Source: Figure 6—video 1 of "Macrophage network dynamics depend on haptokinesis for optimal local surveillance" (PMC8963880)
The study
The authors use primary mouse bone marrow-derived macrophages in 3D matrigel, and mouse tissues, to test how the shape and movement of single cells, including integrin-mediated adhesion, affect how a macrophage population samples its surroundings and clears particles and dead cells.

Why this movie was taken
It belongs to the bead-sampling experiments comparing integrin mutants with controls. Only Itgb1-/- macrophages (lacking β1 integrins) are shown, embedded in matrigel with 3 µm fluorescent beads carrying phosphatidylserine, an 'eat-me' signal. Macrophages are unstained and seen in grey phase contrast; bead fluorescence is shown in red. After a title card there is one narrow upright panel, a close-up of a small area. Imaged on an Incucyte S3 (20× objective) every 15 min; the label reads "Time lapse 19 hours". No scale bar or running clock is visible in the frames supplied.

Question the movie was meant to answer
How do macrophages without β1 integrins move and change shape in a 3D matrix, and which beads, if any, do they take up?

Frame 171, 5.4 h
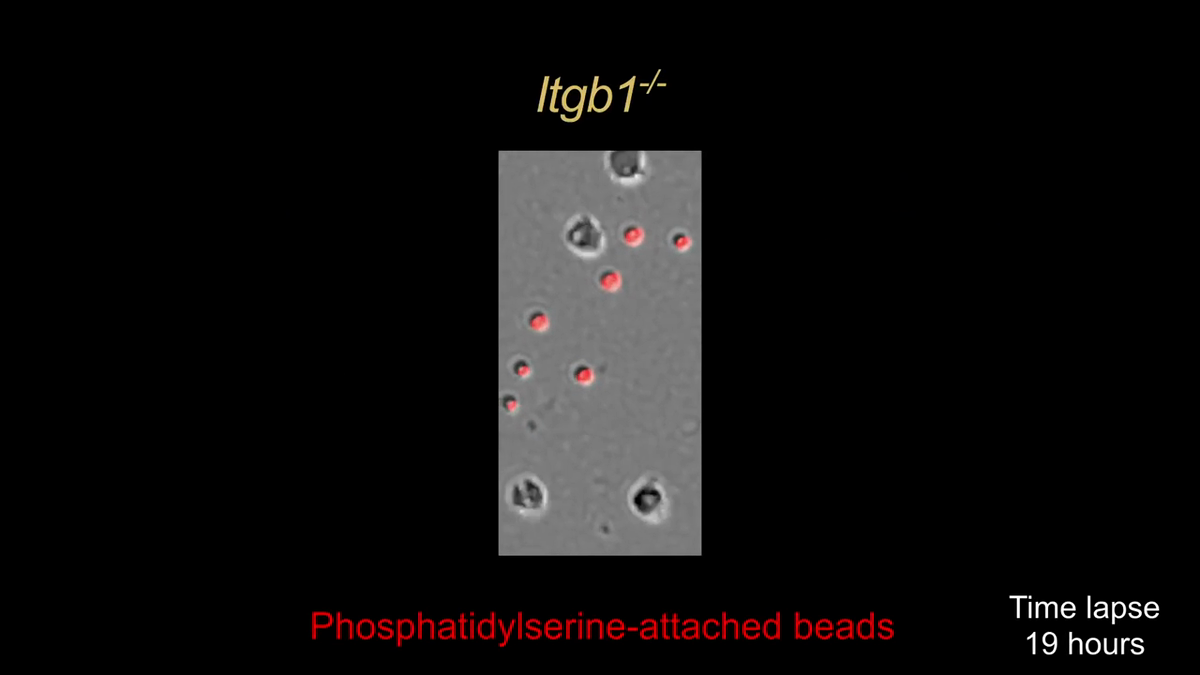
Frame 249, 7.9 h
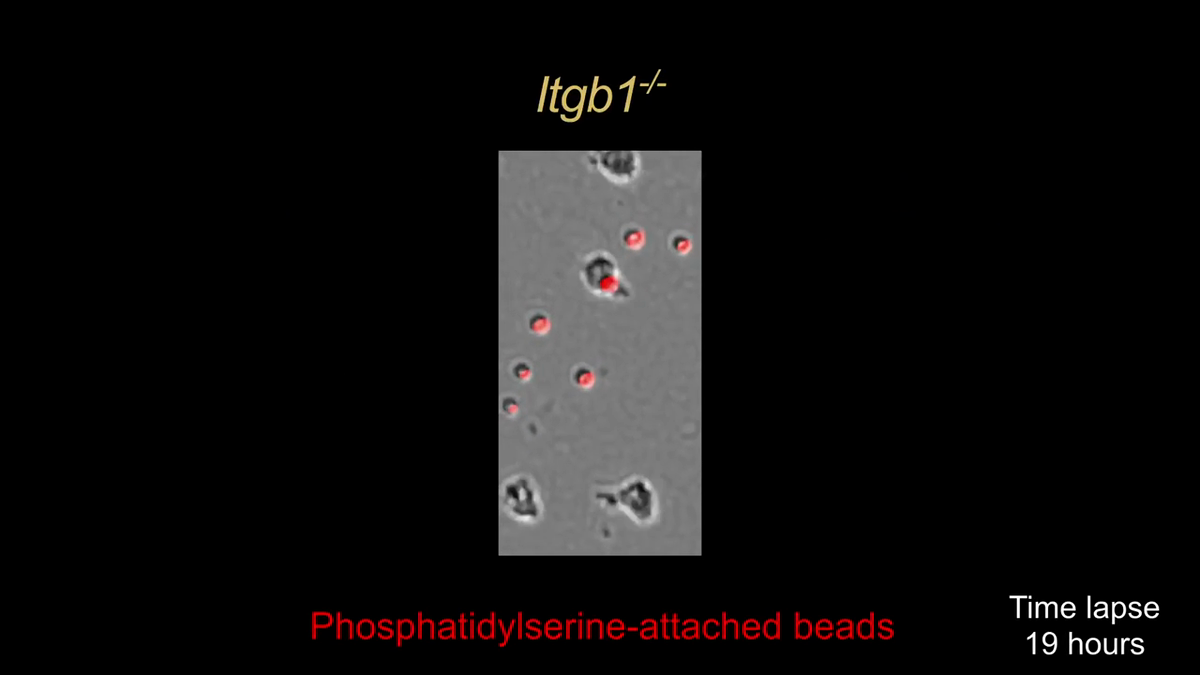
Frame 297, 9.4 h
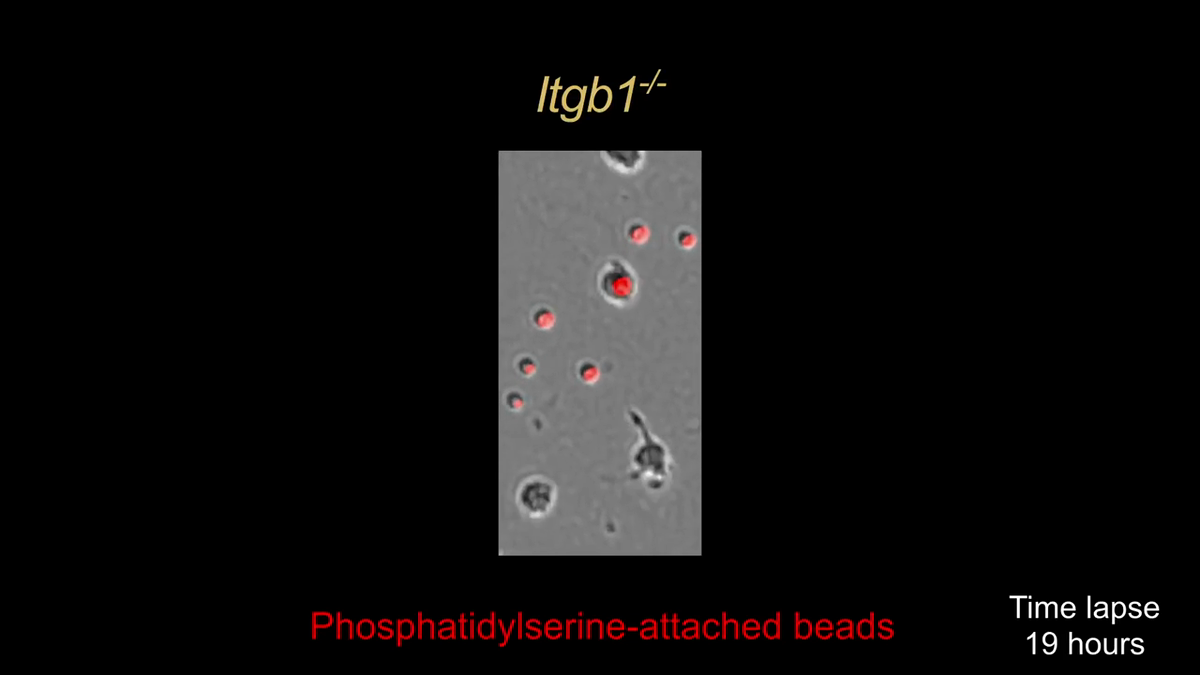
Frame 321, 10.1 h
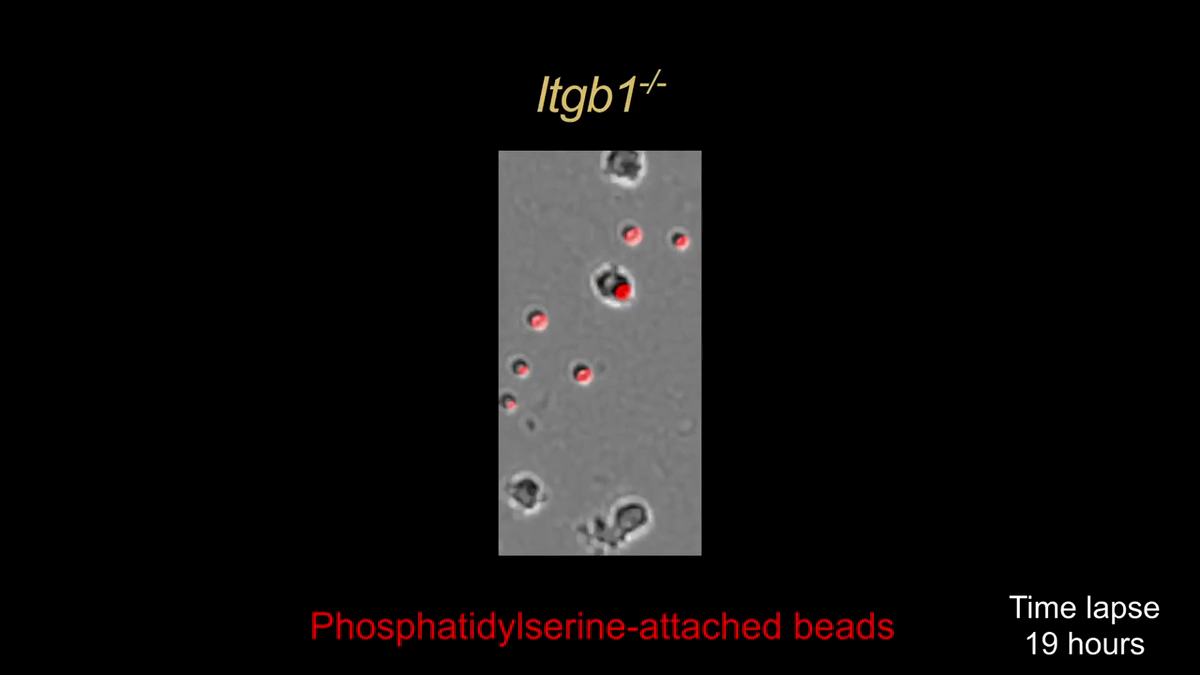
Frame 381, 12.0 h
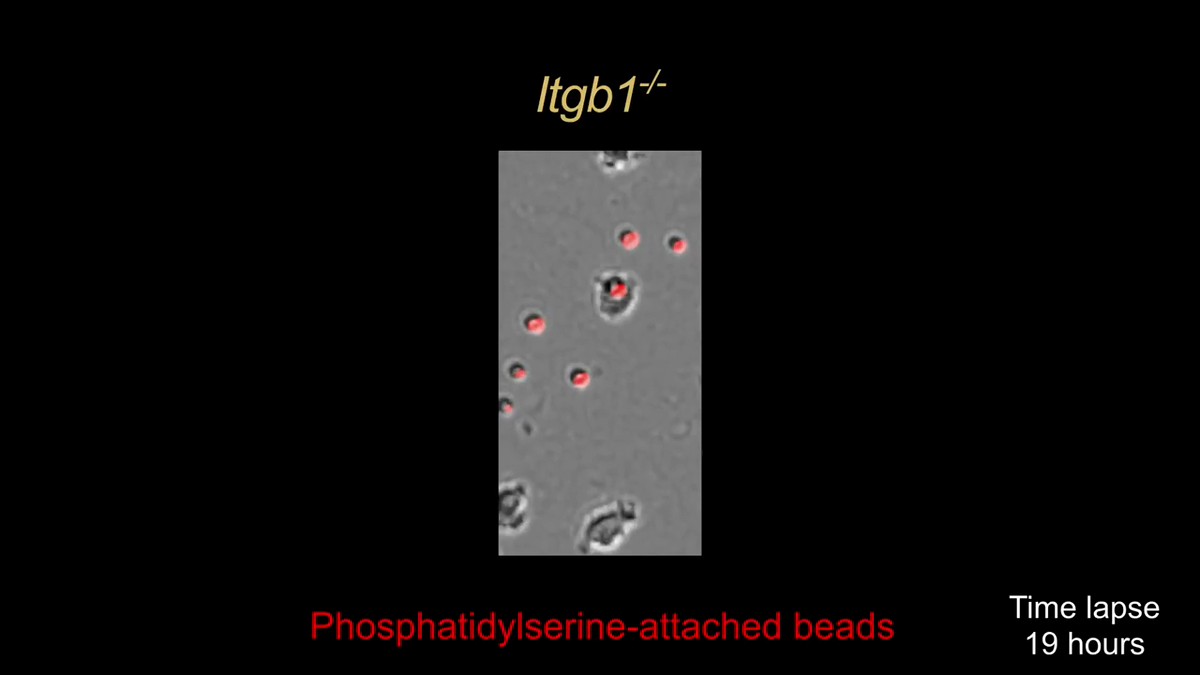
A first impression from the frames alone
The first captured bead is pulled in, returns to its original gel position, and only later leaves it. Frames: using the neighbouring free bead as reference, the captured bead is displaced toward the cell at about 7.3-7.6 h. By about 7.9-8.1 h it lies close to the site it held from the start, now partly within the cell outline. It leaves that site again, in another direction, by 8.7 h. The notes record two-way movement but not the return to the starting place. Established: reconstituted basement membrane gels are viscoelastic, and embedded beads can be held by the matrix. Inference: the bead may still have been tethered to the gel during the first pull and recoiled elastically, so freeing it from matrix could be a separate slow step between binding and carriage. Chance return with cell turning is an alternative.

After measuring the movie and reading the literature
Captured bead briefly recrosses its starting spot
In one macrophage without β1 integrins, a captured bead crossed the spot where it had started about an hour after being pulled in, in a single 15-minute image; this is most simply a bead shifting about in a cell that had come to lie over that spot, but the cause was not tested.

A macrophage lacking β1 integrins touches a phosphatidylserine bead and draws it in; about an hour later the bead is seen where it began. Did the gel pull it back?

This is one event (1 of 1 beads in one Itgb1-/- cell), and the tests that would decide it, fast imaging, depth and tracer beads, cannot be run here. Some tests I could run also went against my first reading. I had said the cell body carried the bead over the spot. With the bead cut out of the cell outline, bead and cell positions correlate only moderately (0.45/0.52), their steps hardly at all (-0.05/0.23), and the cell centre moves away from the site while the bead approaches it. An approach under 0.5 px is rare by chance (0-4% across nulls based on cell position); one under 2 px is not (12-35%), although shuffling the bead's own steps gives 2%.

What is seen: on the paper's clock, contact is at 4:00. After drift correction the bead moves 18 px (6.8 µm) by 4.5 h and lies 0.5 px from its start at 5.5 h, at every threshold tried. But it does not settle. At 5.0 h it is 9.9 px beyond the level of the site; it crosses in one image and is 11.6 px away 15 minutes later. It crosses again at 17.25 h, long after uptake.

What is inferred: the cell arrives over the site, its centre going from 31 to 5 px away between 4.0 and 5.75 h, and its outline covers the site in 54 of 54 later images measured. The bead keeps the bright look of a captured bead. A bead shifting about inside or on a cell parked there will sometimes recross its start. I put this at about 75%.

Elastic recoil stays possible at about 12%. Overshoot and immediate departure speak against it. The nearest free bead shifts by about 0.17 µm towards the site during the pull, but not along the pull, and such shifts recur later. In the companion movie 0 of 5 captured beads return exactly after a clear pull, 2 of 5 reverse, and one, under Y27632, is drawn about 60 px without recoil. Those cells are not Itgb1-/-.

The paper shows this capture but not the images of the return, and its supplements to Figure 6 give only population snapshots and suspension uptake. The nearest opened work, on macrophages lifting bacteria from glass, already treats detachment as a separate step. Left as new is a single unreported recrossing whose cause is untested.

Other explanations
A. Elastic recoil of a bead still tethered to gel (about 12%). FOR: 0.5 px from the site in 1 image; the cell body backs off while the bead approaches; the nearest free bead, about 19 µm away, shifts about +0.45 px towards the captured bead at 4.25-4.5 h, then about -0.1 px. AGAINST: the bead overshoots and does not settle; along the actual pull direction the neighbour's shift is -0.14 px, and shifts of 0.48-0.88 px towards the site recur at 6.25-9.5 h; 0 of 5 other captures return; one is drawn about 60 px without recoil, though under Y27632.
B. The cell pushing the bead back along its own protrusion or a track opened during the pull (about 8% as a distinct mechanism): a process still lies across the site at 4.5-5.25 h. Not separable here.
C. Depth change or overlay bias imitating a return (about 4% as sole cause): threshold robust, but the overlay looks different on dark cytoplasm; accuracy there is probably 1-2 px (inference) and depth is not measurable.
D. Release and re-uptake (about 1%): the bead stays on the cell outline in the 4.25-7.25 h images viewed.

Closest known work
PMC8963880 (source, opened): same capture event and cell approach; bead return not described.
PMC3791455 (opened), nearest other paper: on glass, filopodium retraction alone does not lift surface-bound E. coli; fimbriae stretch and can recoil; detachment needs a lamellipodium underneath. Same: freeing a bound target is a step separate from binding it. Differs: 2D, fimbriated bacteria that do not move while hooked; here the bead moves 6.8 µm by half an hour after contact. It cites Kress et al. 2007 for filopodia pulling targets inward; that paper was not readable.
PMC3316584 (opened by keyword): gel deformation and recovery read from beads around tumour cells; no passage found on phagocytosis.
What is left as new: one unreported recrossing of the start site, cause untested.

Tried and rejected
Cell carriage measured with the bead inside the outline: withdrawn after repeating with the bead removed. Step-shuffle null (0.2% under 0.5 px, 2% under 2 px): reported but given less weight, because it ignores the cell. Neighbour-bead gel deformation: ambiguous; one neighbour, sub-native-pixel shifts. Second capture in the main movie (about 18 h): two beads merge and the movie freezes, not usable. Seven literature searches found no report of a captured bead returning to its gel site; this is a limited title-and-abstract search.

